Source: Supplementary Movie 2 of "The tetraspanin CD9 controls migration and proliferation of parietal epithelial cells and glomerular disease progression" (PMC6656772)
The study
The authors ask what the membrane protein CD9, a tetraspanin, does in parietal epithelial cells (PECs) of the kidney glomerulus, using mouse disease models, human biopsies and a cultured PEC line.

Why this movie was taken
It is one of six movies of an undirected gap-closure assay comparing Cd9 shRNA with scramble shRNA PECs, each unstimulated, with HB-EGF or with PDGF-BB. Here the PECs carry a lentiviral shRNA against Cd9 and are stimulated with HB-EGF (10 ng/mL in the methods). Cells were grown to confluence in a two-well ibidi insert and kept overnight in 1% serum; removing the insert left a cell-free gap of about 500 µm. Single panel, greyscale transmitted light, no fluorescent marker. One picture every 30 min; the movie description gives 24 h in total (the methods mention 12 h, but 49 frames fit 24 h). No clock or scale bar is visible in the frames supplied.

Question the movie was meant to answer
How do Cd9 shRNA PECs behave at the edges of a cell-free gap, and how much of it do they cover over time, when HB-EGF is present?

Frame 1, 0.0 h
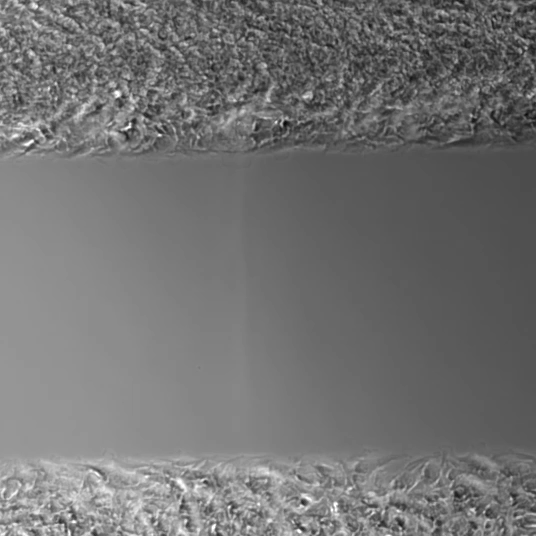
Two confluent sheets of parietal epithelial cells (PECs) face each other across bare substrate, and most of their margin cells have not yet begun to invade it. In the glomerulus, PECs form a quiet, flat lining of Bowman's capsule; in crescentic glomerulonephritis and focal segmental glomerulosclerosis, activated PECs migrate, proliferate and deposit matrix. Normally a free edge removes contact restraint on one side, so border cells polarise, extend Rac- and Arp2/3-driven lamellipodia, grip through integrins and pull followers along by their junctions. HB-EGF should promote this through EGFR, via ERK and PI3K. In other cells, the tetraspanin CD9 organises membrane complexes of integrins, growth factor receptors and the HB-EGF precursor, so the test is whether PECs depleted of CD9 still turn soluble HB-EGF into movement.

Here the interior cells are packed so densely that single outlines are hard to trace, while those bordering the gap are flatter and more spread, many lying along the edge, probably because they grew against the insert wall. Both fronts are nearly straight, with only slight thin protrusions, and no cells lie in the gap. Later closure could combine spreading, migration and division, and its attribution to CD9 needs the scramble movies.

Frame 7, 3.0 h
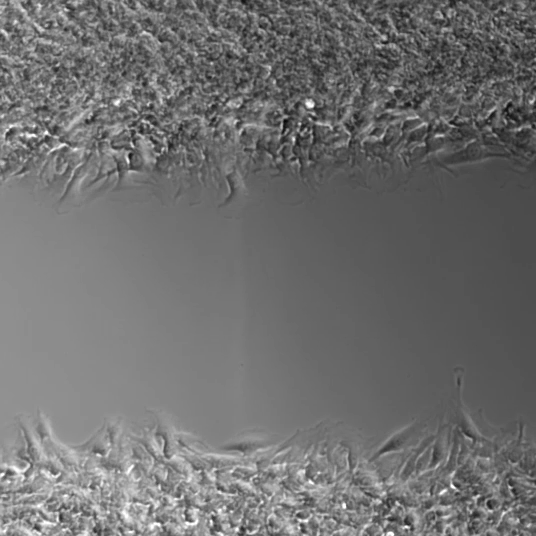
Depletion of CD9 has not stopped the border PECs from polarising into the gap: both sheets are now invading it. The first protrusions are out by 0.5 h, too early for division to be the main driver, so spreading and crawling probably account for most of this advance. Taking the starting gap as 500 µm, each front has moved about 35 µm on average, covering roughly 14% of the gap, with pointed clusters further out. Many cells that lay along the edge now point across it. Thin, veil-like lamellipodia spread from the upper margin, while the opposite sheet sends out clusters of elongated cells.

One cell leads by far, its narrow process ending in a small fan that has reached about 150 µm from the original edge, though its body stays close to the sheet. Between clusters the margin is concave and some cells still lie along it, perhaps held by tension between neighbours. Rac-driven protrusion and adhesion to the substrate evidently still work, but whether HB-EGF adds to them cannot be judged without the unstimulated movie.

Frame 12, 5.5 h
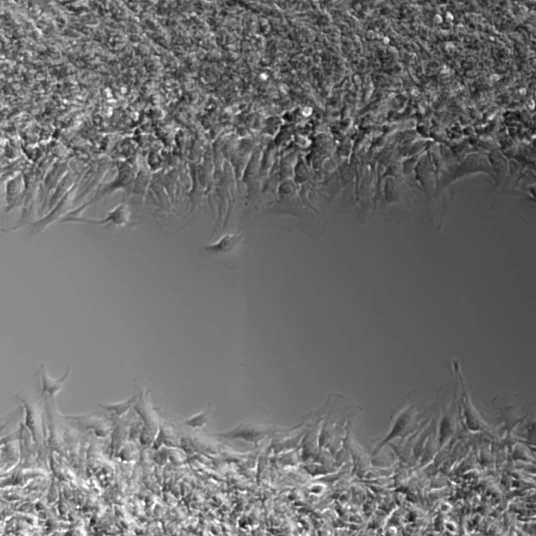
The CD9-depleted PECs have gone from extending protrusions to moving cell bodies, mostly as attached sheets, leaving about 70% of the gap open. The upper front advances about 45 µm and the opposite front about 35 µm. In the upper sheet, several rows behind the edge are now flattened and aligned across the gap, so followers are being recruited through traction, relief of crowding, or both.

A few cells outrun their neighbours. One from the upper margin crawls fairly steadily at about 40 µm/h behind a broad lamellipodium. Another advances while a thin tail, fainter by 5.5 h, still ties it to the sheet, so it moves forward without having clearly released its rear. EGFR signalling loosens cohesion in other epithelia, but its role here is a guess. The long-process cell has stalled since 3.5 h and lost its fan, so its early reach did not become sustained migration.

Cells stretched along concave margins still lag. Bright rounded cells within the sheets could be dividing or dying.

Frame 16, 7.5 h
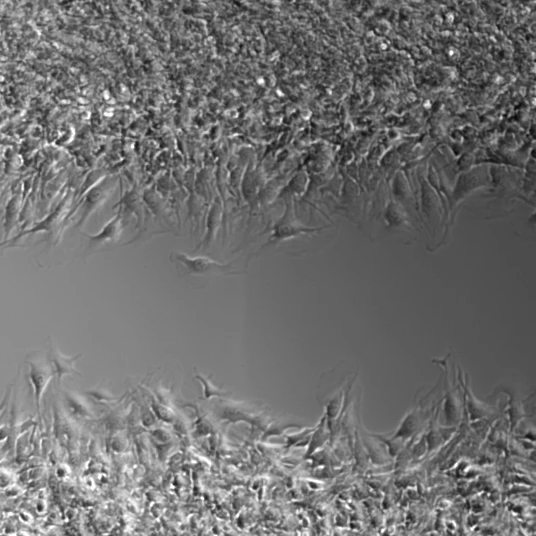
The CD9-depleted PECs keep closing the gap, but the work is shifting from a few forward cells to the mass of the sheet. The upper front gains very roughly 30 µm, and somewhat over half of the gap remains open. The fast scout from the upper margin slows its forward advance to less than half its earlier pace and stretches sideways, with opposing processes along the front. A second cell pushes out from the same sheet by 6.0 h, then also slows and spreads laterally. Competing protrusions are probably splitting traction, so these scouts lose forward polarity while followers catch up.

In the opposite sheet, a follower crawls about 60 µm behind a broad lamellipodium, trailing a thin tail, and draws nearly level with its branched leader. The long-process cell still gains no ground. A neighbour pushes up beneath its forked tip from 6.0 h, and by 7.5 h the tip seems joined to that neighbour, while the original cell ends in shorter processes beside it. Pointed clusters advance while concave bays lag, which fits uneven tension along the margin. No division is evident at the fronts, so crawling and spreading still explain the advance best.

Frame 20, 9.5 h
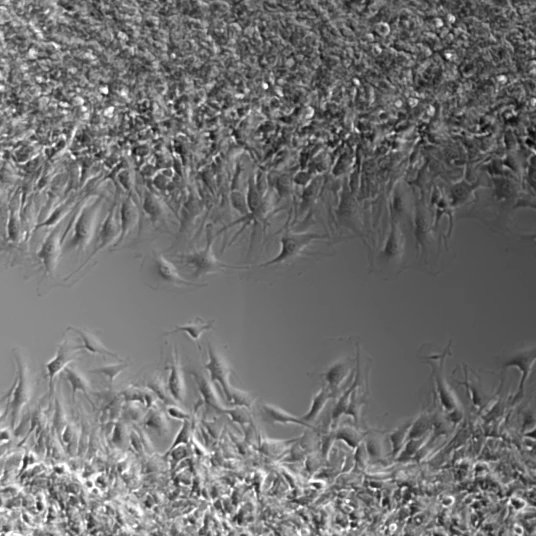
The CD9-depleted PECs keep closing the gap, leaving roughly 45% open, and leadership passes to new cells. In the opposite sheet, a small cell beside a concave bay crawls nearly 100 µm in 2 h (about 50 µm/h) with a spread front and a narrowing rear, and two elongated cells follow. Single-cell escape therefore continues, against my earlier reading that the work was passing to the sheet.

The fast scout from the upper margin now drifts mainly sideways. A follower advances about 65 µm, meets it around 8.5 h and then spreads too; contact repolarisation may be adding to the scout's turn, although its sideways stretch came first. The long process has changed hands: its tip persists as a thin transverse bar, the original cell's own processes stop short of it, and the neighbour's protrusion passes it by 8.5 h.

Cohesion looks uneven: smooth openings or very thin cells appear within the opposite sheet, and two upper-sheet cells become compact and spidery, probably through contraction. A bright rounded body at 9.0 h is gone by 9.5 h, too briefly seen to call division or death.

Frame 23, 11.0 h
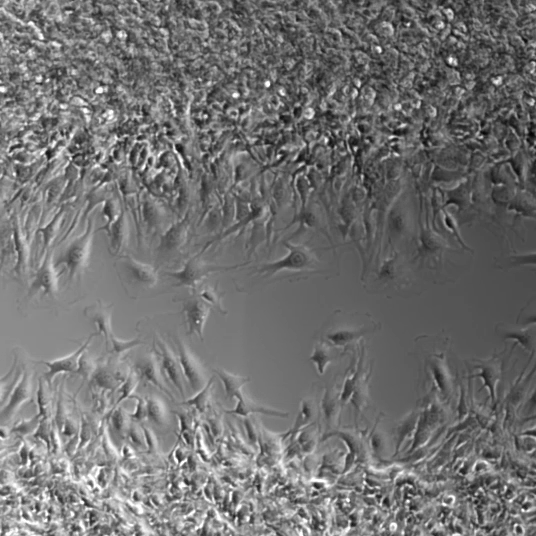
The CD9-depleted PECs begin to bridge the gap, now about one third open, by sending individual cells across from the opposite sheet. The small leader slows to about 35 µm/h, while a larger follower crawls nearly 90 µm in 1.5 h, draws in its long tail and detaches after 10.5 h. By 11.0 h they lie together just short of the upper sheet, the leader's fine processes apparently touching an upper-sheet scout. Rear release, probably by myosin contraction and integrin turnover, lets them outrun cohesion. Two more cells advance about 60-80 µm from another cluster, leaving deep bays between.

Where the long process had stalled, the neighbour that took over its tip now spreads a broad fan, and its body moves forward about 45 µm, fastest after 10.5 h. The original cell beside it also starts to advance behind a separate lamella, so a stalled stretch of margin can resume migration. Both spidery cells in the upper sheet elongate again, favouring reversible contraction over death. The two scouts that met earlier edge apart, consistent with contact repolarisation, while the upper front gains about 45 µm in places.

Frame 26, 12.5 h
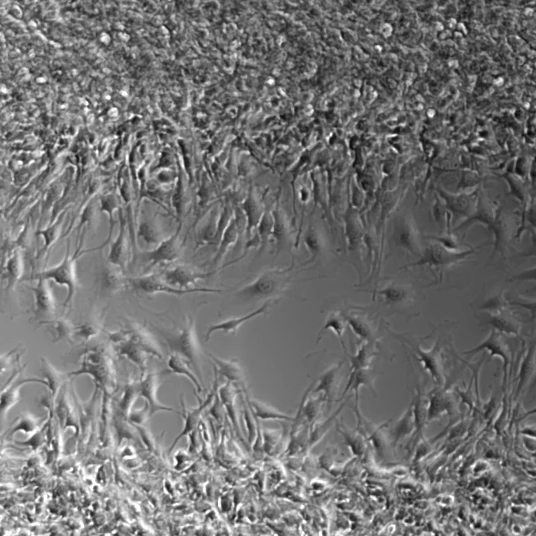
The CD9-depleted PECs now meet across the gap, and two arrivals respond differently to contact. The small leader from the opposite sheet, which had touched an upper-sheet scout, thins to a spindle by 11.5 h, then moves roughly 50 µm away into open substrate. This resembles contact inhibition of locomotion, in which contact typically suppresses Rac locally and a new front forms elsewhere. The larger follower instead settles beside the scouts and stretches along the front with a long process, so contact ends its crossing without repelling it. Such retained contact sensing would argue against wholly unrestrained invasion.

Very roughly a quarter of the gap remains open. Along one stretch, cells from both sheets approach within tens of µm, and the opposite sheet extends broad, thin lamellae. Behind these leaders, smooth-edged openings enlarge between arched cells, suggesting that traction pulls cells apart faster than followers fill in. Deep bays still lag. I see no clear division among the front cells, so migration and spreading remain the likeliest drivers.

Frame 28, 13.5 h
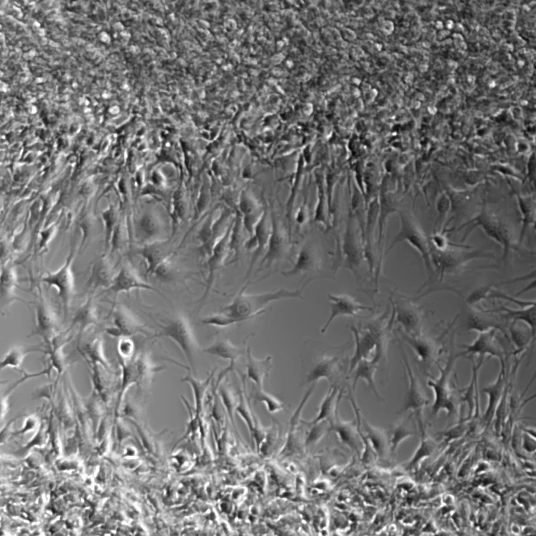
The CD9-depleted PECs turn first contacts into bridges. In one stretch, upper-sheet cells meet opposite leaders, forming a continuous chain of bodies and processes by 13.5 h; elsewhere an upper scout advances about 45 µm onto an opposing cluster. The front is now a porous network, with very roughly a fifth of the gap between leaders still open.

The spindle that left a scout barely moves, while another scout crawls about 50 µm up against it, drawing out a long tail. Its earlier escape therefore gave no lasting repulsion, which weakens my contact-inhibition reading. The larger follower shortens its process and shifts sideways along the upper front.

Beside a growing hole in the opposite sheet, a leader appears to recoil about 60 µm, contracts, then elongates again, probably because tension overcame its front adhesions. One cell nearby rounds up brightly by 13.5 h: it may be entering mitosis, but detachment or death remains possible until daughters appear.

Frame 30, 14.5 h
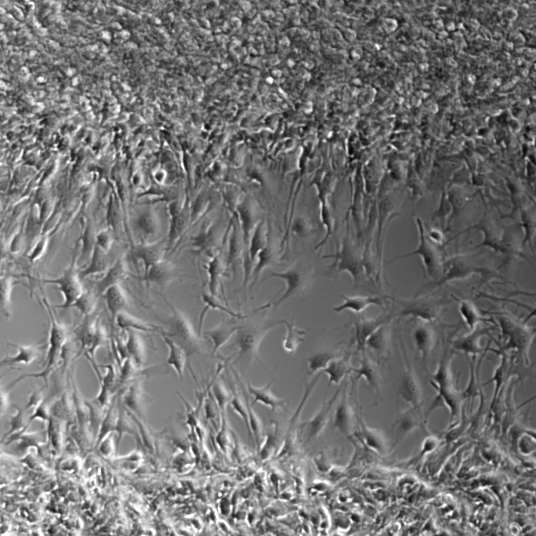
The bright cell that rounded up among the opposite sheet's leaders probably divided. At 14.0 h two bright bodies lie end to end in its place, and by 14.5 h only flattened cells remain there, as expected if daughters re-adhered quickly. This favours mitosis over death, although overlapping neighbours blur the daughters' outlines. One division adds little area, so migration and spreading still do most of the closing.

The CD9-depleted PECs also bridge the middle of the gap. The upper-sheet scout that had crawled up to the spindle carries on across: its visible nucleus advances about 50 µm more and its body spreads among the opposite leaders, while its long tail thins behind it. Other upper-sheet cells apparently string down to the spindle. Contact therefore does not turn this scout back. A small cell leaves an opposite cluster as a thin spindle, crawls roughly 75 µm into the central pocket, then shortens with a rounded rear, probably by myosin contraction. Another apparently crawls into a large bay and subdivides it. Smooth-edged holes elsewhere persist, so bridging still outpaces infilling.

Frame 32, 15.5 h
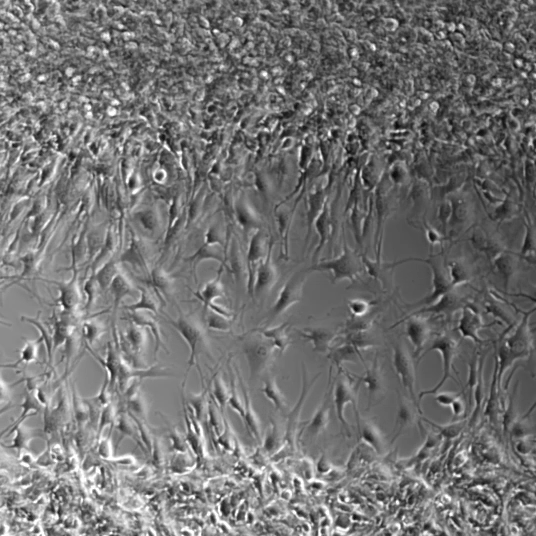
The CD9-depleted PECs now add division to migration. Among the cells bridging the gap, a compact cell at 14.5 h gives way to two bright, touching spheres at 15.0 h and to flattened cells by 15.5 h, the sequence expected of mitosis and re-adhesion. Nearby, beside a hole in the opposite sheet, another cell rounds up at 15.0 h and two bodies occupy its place at 15.5 h, probably its daughters. A spiky cell in the central pocket contracts and rounds without a visible partner, so its fate is open. HB-EGF through EGFR-ERK, and relief from crowding, could both favour cycling, but neither is tested here. Division now adds cells, though spreading still covers most ground.

Bridging also continues: a broad cell extends a fine process from mid-gap to an opposite cluster, partitioning the large bay. The small cell previously in that bay apparently retreats, so infilling is not one-way. Smooth-edged holes persist, some crossed only by thin, probably tensed processes.

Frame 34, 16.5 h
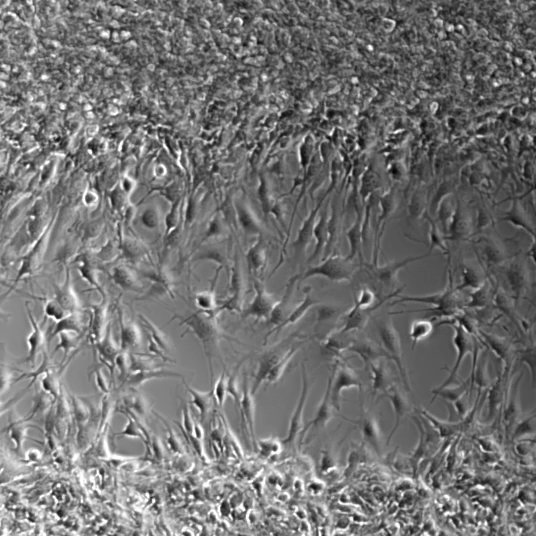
The CD9-depleted PECs are now remodelling their network more than filling it, and net coverage hardly changes. Cells keep rounding up: a spread cell beside a large hole on the opposite side becomes a bright body between 16.0 and 16.5 h, and its retreat enlarges the hole. A bridging cell near mid-gap contracts at 16.0 h and is rounded by 16.5 h. Both may be entering mitosis, but neither yet shows daughters. The pair beside the same large hole flattens by 16.0 h and extends processes, supporting my earlier reading of division. The single rounded cell in the central pocket stays undivided for an hour and now appears attached by a process, so its fate is still open.

Traction probably keeps other spaces open. A smooth-edged opening widens within the opposite sheet around one small, angular cell, and a small cell retreats toward mid-gap, leaving its bay emptier. Meanwhile a long lateral process nears or touches a thin process from the next cluster, starting to partition another bay.

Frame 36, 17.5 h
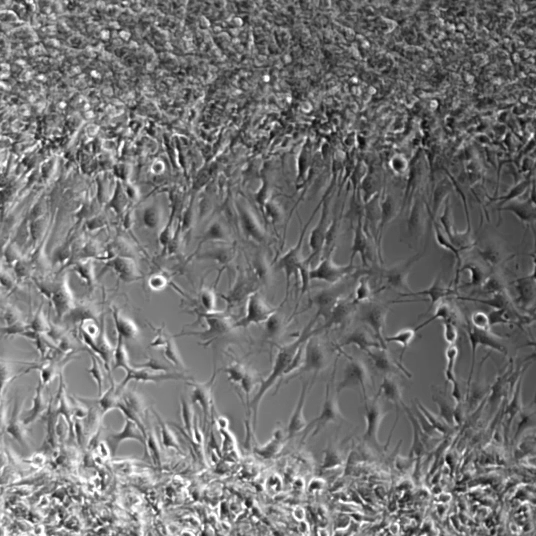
The CD9-depleted PECs still spend their activity on rounding, dividing and re-spreading, so net coverage changes little. Beside the large hole on the opposite side, an elongated cell rounds up by 17.0 h; by 17.5 h two bright bodies lie end to end there, their thin extensions forming a strand across the hole. They are probably daughters re-adhering, perhaps along the mother's retraction fibres, so a division that first bared substrate may help partition it.

The earlier bright cell beside this hole re-spreads by 17.0 h, apparently undivided, and the rounded cells near mid-gap and in the central pocket flatten or narrow without clear daughters. My suggestion that the first two were entering mitosis therefore weakens; reversible contraction fits better.

Another spread cell bordering the central pocket becomes a sphere by 17.5 h, enlarging the pocket; division or detachment remains possible. The small angular cell spreads arms between two smooth-edged openings, probably holding them apart under tension.

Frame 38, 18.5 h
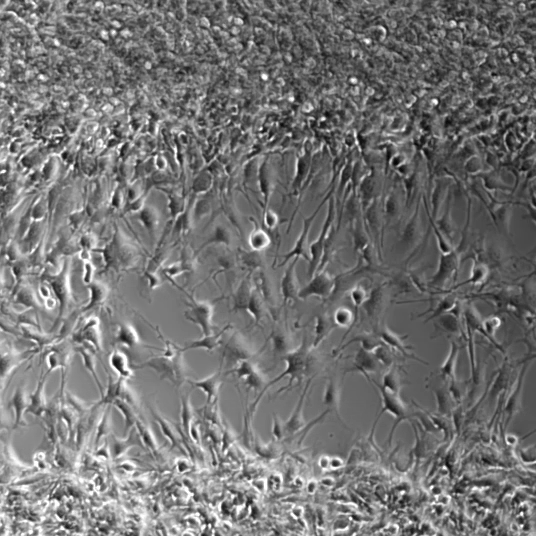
The CD9-depleted PECs are now dividing faster than they fill the gap. The sphere beside the central pocket did divide: two small cells sit side by side there by 18.0 h and remain, angular and attached, at 18.5 h. On the left of the network a cell rounds up at 18.0 h and two bright bodies replace it by 18.5 h, while at the opposite margin a contracted cell gives way to a similar pair. The earlier pair beside the large hole flattens into it, supporting division. Two more spread cells become spheres by 18.5 h, but their fate is open.

Each mitotic rounding gives up area before daughters re-spread, so net coverage still changes little. The bridges are reversible too: the cell with the long lateral process appears to withdraw it and round up, reopening a bay. The spiky pocket cell balls up at 18.0 h, then re-extends processes to its neighbours, which argues against death. The two smooth openings around the angular cell are largely filled, so local infilling does occur.

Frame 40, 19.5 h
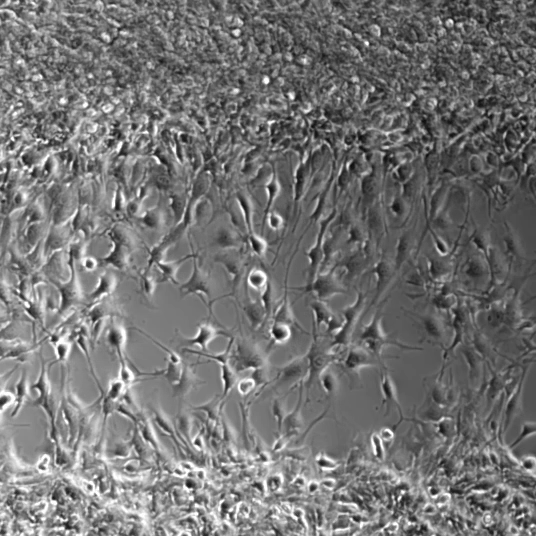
The CD9-depleted PECs continue to divide without gaining much ground. Near the upper front, the sphere at 18.5 h becomes two irregular, touching bodies at 19.0 h, and elongated cells lie there by 19.5 h, so post-mitotic re-adhesion and repolarisation probably take under an hour. On the left of the central pocket, a contracted cell turns into a bubbly sphere, then two linked bodies. Death could also cause such blebbing, but the outcome favours cytokinesis. A leader's neighbour rounds up at 19.0 h. By 19.5 h a bright pair lies about 50 µm nearer the opposite margin, probably its daughters displaced along adhesions, although that link is uncertain.

Several further cells are round by 19.5 h, fate unknown, so rounding still offsets re-spreading. The bright pair at the opposite margin has flattened. Smooth-edged pockets persist, and one pocket cell is held between neighbours by long, straight processes, as expected of a tensed network whose cells pull on each other rather than spread inward.

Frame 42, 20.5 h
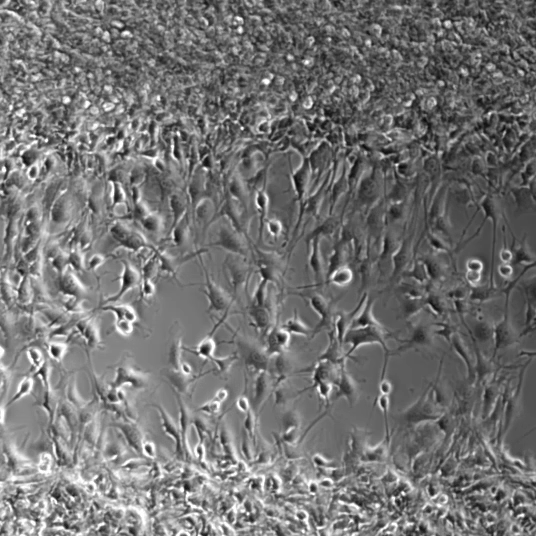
The CD9-depleted PECs keep dividing, and three cells whose rounding was unexplained at 19.5 h now have clear outcomes. Two near the middle become touching pairs by 20.0 h, with flattened cells in their place by 20.5 h; the third elongates, then gives way to a small pair. Two more pairs appear in the upper network within half an hour. This cluster of divisions about 14-20 h after edge release could reflect cell-cycle re-entry after low serum, prompted by HB-EGF or lost crowding, but the movie cannot separate these.

Division also shows its mechanical cost. On the left, a tethered cell loses its long link to the opposite cluster, rounds by 20.0 h and becomes a pair by 20.5 h, while a neighbouring process withdraws, so pockets merge. By contrast, a cell dividing on a strand keeps attachments at both ends, and a broad opposite-sheet cell spreads into another pocket. These gains and losses leave net coverage little changed.

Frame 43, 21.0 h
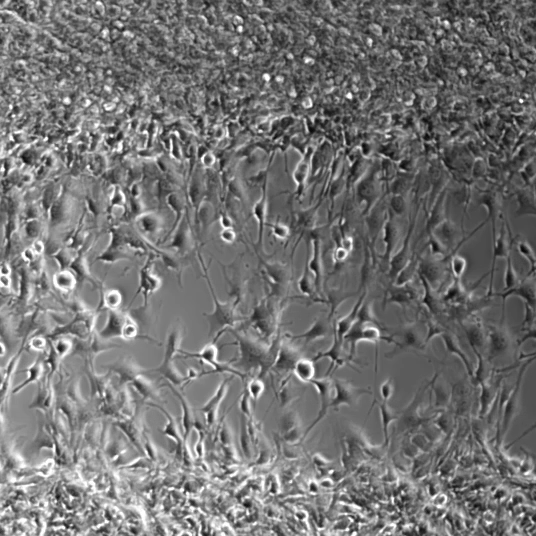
The CD9-depleted PECs are still cycling, and each division gives ground back before daughters reclaim it. In the upper network, a broad cell with a long side process at 20.5 h is gone, and two touching bright bodies lie in its place at 21.0 h, probably its daughters. The process has disappeared, widening the left pocket. Two more cells are now spheres, one among the left-hand cells and one near mid-gap, with unknown fate. A large branched cell bordering the central pocket also contracts, which could be mitotic rounding or lost adhesion.

Recovery runs in parallel. The strand pair begins to elongate along its strand, and an upper-network pair on the right becomes two spindles, so existing adhesions probably guide re-spreading. Below the left pocket, a compact cell flattens into a thin lamella that joins its neighbour's, the clearest infilling here. Its gain is roughly offset by the retractions, so net coverage hardly changes.

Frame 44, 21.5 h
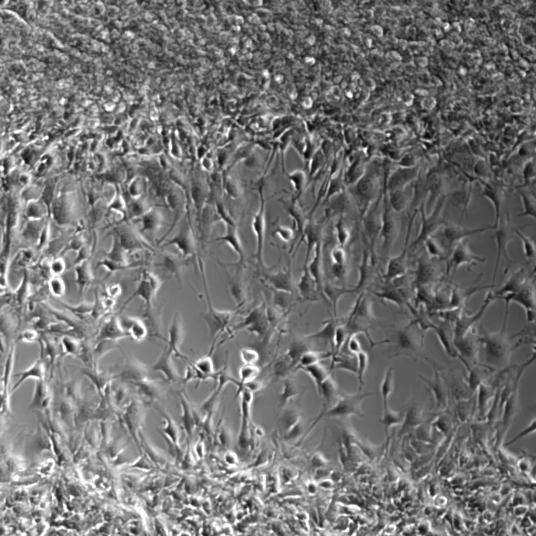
Several unexplained rounded CD9-depleted PECs from 21.0 h now appear to have been in mitosis. Two left-hand spheres give way to touching pairs by 21.5 h. The mid-gap sphere is replaced by two darker, elongated bodies, probably daughters already flattening. The contracted branched cell beside the central pocket likewise becomes two slender bodies, favouring mitotic rounding over lost adhesion. A bright pair also replaces a compact cell near the opposite clusters, roughly 40 µm closer to mid-gap, perhaps its daughters shifted along attached processes.

Earlier daughters recover their grip: the upper-network pair beside the left pocket is now two angular, stretched cells, presumably through renewed integrin adhesion and Rac-driven spreading. A left-hand cell's formerly free process now reaches the upright cell across the left pocket, partitioning it, while the spiky cell above broadens and thin lamellae edge inward. Re-spreading may slightly outpace rounding here, but large smooth-edged pockets remain, so overall closure advances little.

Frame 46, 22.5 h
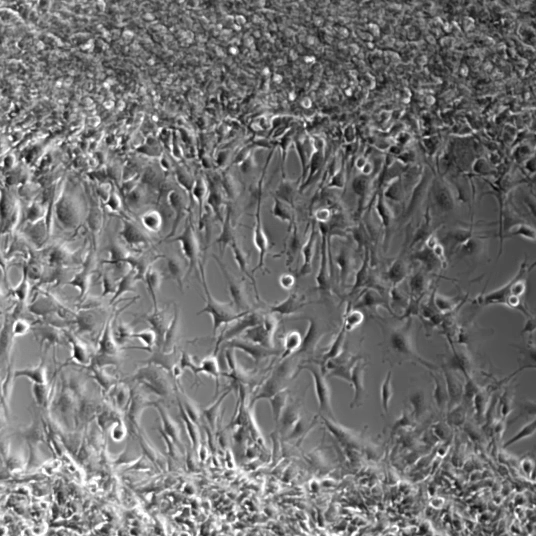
The CD9-depleted PECs keep dividing, but for once re-spreading visibly wins on the left of the network. The two left-hand pairs and the pair near the opposite clusters have flattened by 22.0 h, so daughters regain adhesion within about half an hour. The left pocket narrows as the spiky cell stretches down its side and thin lamellae fill the bay below, presumably through Rac-driven protrusion and integrin grip.

Elsewhere division still costs ground. A branched cell on the far right becomes a large sphere at 22.0 h, then a touching pair by 22.5 h; a long process from above no longer reaches it, so neighbouring pockets join. An upper-network cell also rounds, then gives way to a pair. Several new spheres have no known outcome. One near mid-gap looked granular and fragmented at 22.0 h before appearing compact, so death is possible there. The left-hand rounded cell at 22.0 h re-extends processes without clear daughters, consistent with reversible contraction.

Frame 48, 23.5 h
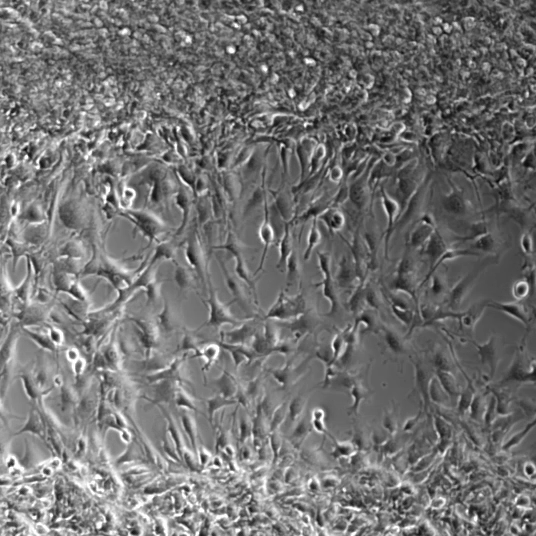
The CD9-depleted PECs divide in quick succession while tension reopens part of the network. Both spheres near mid-gap become touching pairs by 23.0 h and flatten by 23.5 h. On the left, a contracted cell rounds up at 23.0 h, then gives way to a pair. The sphere in the upper left is replaced by two darker, spreading bodies, probably daughters. The possibly dying cell is a dark, granular remnant at 23.0 h and no longer distinct at 23.5 h, which fits death better than division, though it could have merged from view with its neighbour.

Two smooth, rounded openings appear among the left-hand cells as one stretches into a long diagonal strand, probably because actomyosin pull exceeds local adhesion, yet most of the left's gain holds. Near the opposite clusters, a spindle crossing the pocket rounds up, and a bright pair then lies about 50 µm nearer that margin, perhaps its daughters. On the far right, broad thin cells spread into the pockets that the earlier division had joined. Coverage therefore edges up by one to three points, so re-spreading slightly outweighs rounding and tension here.

